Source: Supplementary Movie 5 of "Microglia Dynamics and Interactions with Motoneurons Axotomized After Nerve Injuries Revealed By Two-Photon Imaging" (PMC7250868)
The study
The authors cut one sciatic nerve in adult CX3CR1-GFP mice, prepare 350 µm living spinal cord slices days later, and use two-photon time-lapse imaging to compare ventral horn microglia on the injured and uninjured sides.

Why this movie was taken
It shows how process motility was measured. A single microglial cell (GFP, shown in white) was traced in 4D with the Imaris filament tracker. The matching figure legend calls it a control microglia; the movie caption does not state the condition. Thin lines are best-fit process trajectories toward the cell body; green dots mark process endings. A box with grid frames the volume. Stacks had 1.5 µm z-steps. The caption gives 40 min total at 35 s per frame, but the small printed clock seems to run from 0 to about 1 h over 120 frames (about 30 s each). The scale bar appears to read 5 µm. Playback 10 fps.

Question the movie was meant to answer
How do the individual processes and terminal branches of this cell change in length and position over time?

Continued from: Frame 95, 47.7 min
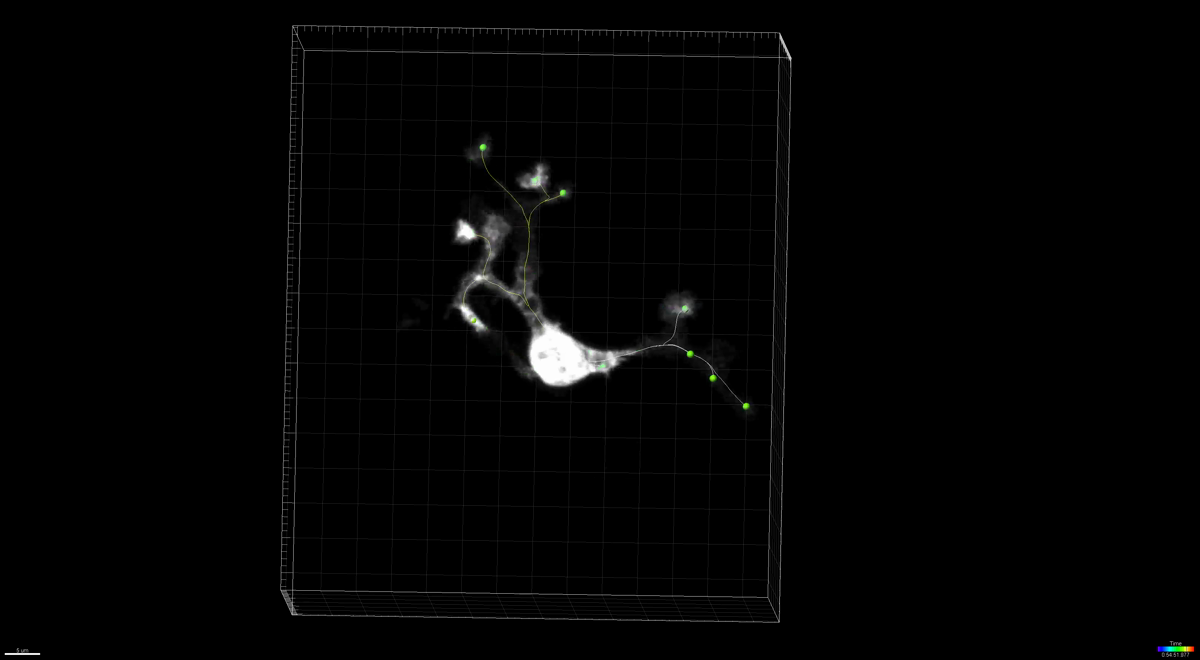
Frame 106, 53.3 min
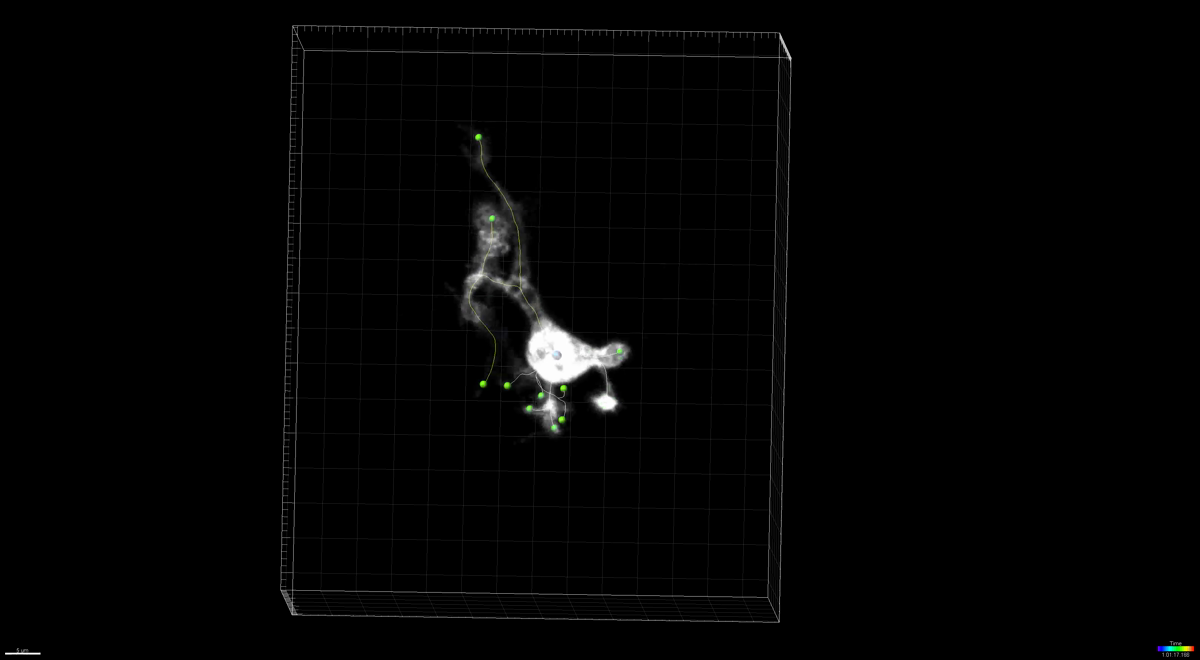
The microglial cell gives up its last long arm opposite the arched side and sprouts new processes from the soma, which stays fixed. The upper arm's side branch first extends about 5 µm, then withdraws within roughly two minutes. Only then do two short sprouts appear, one from the soma and one from the arm's base. The arm itself then loses about 13 µm in 2 min 20 s by the clock, leaving a bulbed stub, while the sprouts reach 6–7 µm. One frays, and the other ends in a compact bright head. Withdrawal probably frees membrane and cytoplasm for local actin protrusion, though early sprouting precedes the main collapse. Even a primary process proves largely dispensable here, while the soma that bears it keeps its place.

On the paired tip's process, one fork arm lengthens and then vanishes as GFP fills its sister's shaft, securing the outer patch I had doubted. The forked sprout's inner tuft spreads back along its shaft without losing much reach. The outer hook dims and broadens; its new traced extension crosses mostly dark space.

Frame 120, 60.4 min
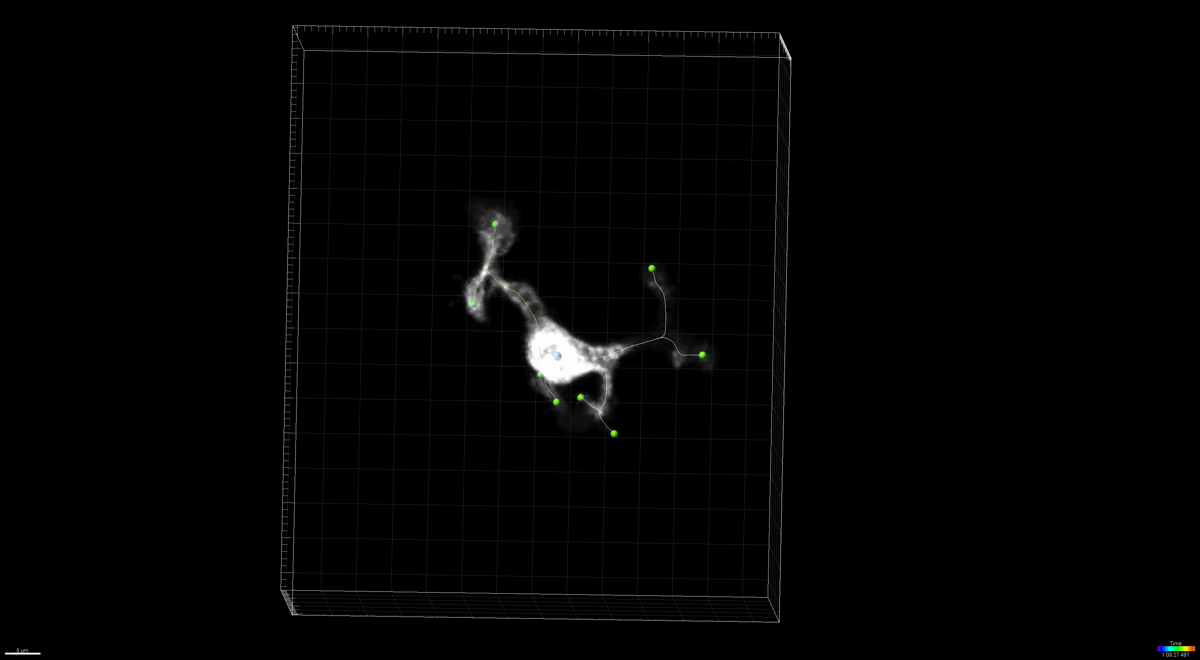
The microglial cell gives up its longest remaining branch and regrows the arm it had just withdrawn, with the soma still fixed over 8 min 10 s by the clock. The paired tip's process loses most of its roughly 20 µm within about 2.5 min, shrinks to a bulb, then merges into the trunk. A faint GFP spike briefly outlasts the shortening trace, which therefore overstates the first step.

Opposite, the bulbed stub frays first, then elongates about 11 µm by its trace. GFP clearly fills only the inner shaft, so the outer fork is less secure. That arm's base was thus a site of renewed protrusion, probably supplied by recycled membrane and cytoplasm.

A small bump on the soma becomes a process about 10 µm long, then retracts. Its tuft overlaps the forked sprout's outer hook, so ownership is uncertain; their separation argues against fusion. The inner branch persists with a broad head.

Beneath the soma, the frayed sprout shrinks, and its long traced extension crosses mostly dark space. The bright-headed sprout repeatedly spreads and compacts before thinning into a curved shaft.

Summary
Microglial cells survey tissue by continually remodelling actin-driven processes around a nearly stationary soma. By the printed clock, about 70 min here, the soma's centre stays within about 1 µm, while the arbor grows, shrinks to a third, and rebuilds. At 0 min the cell reached about 26 µm. Tips gathered cytoplasm into tufts, forked and stretched into stalks at roughly 2–5 µm/min, and by 22 min three long arms reached about 26–34 µm. Meanwhile the soma's outline broadened by about a third and became teardrop-shaped.

Large withdrawals followed. The longest branch collapsed at 22–24 min at roughly 10 µm/min, and the arched process withdrew from 25 to about 39 min. Projected GFP area outside the soma fell from about 220 to 72 µm² by 40 min, then recovered to about 200 µm² by 48 min as sprouts rose from former branch bases, one forking at about 44 min. The lower arm repeatedly withdrew and regrew before shrinking to its root by about 53 min. The paired tip's process regrew to about 33 µm by 55–62 min and then collapsed, while the upper arm withdrew by 61 min and partly regrew. Recycled cytoplasm and membrane probably fed new growth, though no transfer was traced.

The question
The movie partly answers it. Individual endings alternate between extension, pausing, splitting and retraction, largely out of step with one another. Most short branches last minutes, while some long arms persist for tens of minutes before they too collapse. The 0, 9.9 and 22.2 min frames show growth and branching, the 35.0 min frame shows loss of the longest branch and shortening of the arch, the 47.3 min frame shows the rebuilt arbor, and the 69.5 min frame shows a replaced, shorter one. Bright processes are measured convincingly. The dim arms opposite the arch are not: traces there jump 7–14 µm in one step or cross dark space, so their motility is probably overestimated. One cell cannot show what is typical.

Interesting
First, volume often moves into the shaft before a tip withdraws (about 15, 22, 25, 29, 43 and 50 min). Distal actin disassembly with contraction could drive this backflow. I am fairly confident of the sequence, not the mechanism. Imaging F-actin with a GFP volume marker, with and without myosin II inhibition, would test it.

Second, a ring about 3 µm across on the arched process stays within 1–2 µm of one spot from about 14 to 33 min, apart from a few minutes when bright cytoplasm hides it, while the process collapses around it. It then travels about 11 µm to the branch base by about 38 min. It looks like the hollows called phagosomes in the study's companion movie of activated microglia, so an object held and then taken in is a good guess, but nothing here labels a target or lysosomes. Membrane and lysosome dyes, labelled synapses or debris, and later electron microscopy would distinguish it from a looped lamella.

Third, arbor size swings widely. Maximum reach is about 33–36 µm for much of the first 40 min, about 24 µm at 47–50 min, about 34 µm at 55–62 min and 20–24 µm at the end. The rebuilding argues against simple run-down from slicing or phototoxicity, although drift in depth could add to the changes. In hippocampal slices, surveillance and ramification have been reported as stable over long imaging (PMC5783715), so it is unclear whether such swings are ordinary in single cells. Comparing many cells at varied laser dose and slice age, with deeper stacks and in vivo imaging, would help.

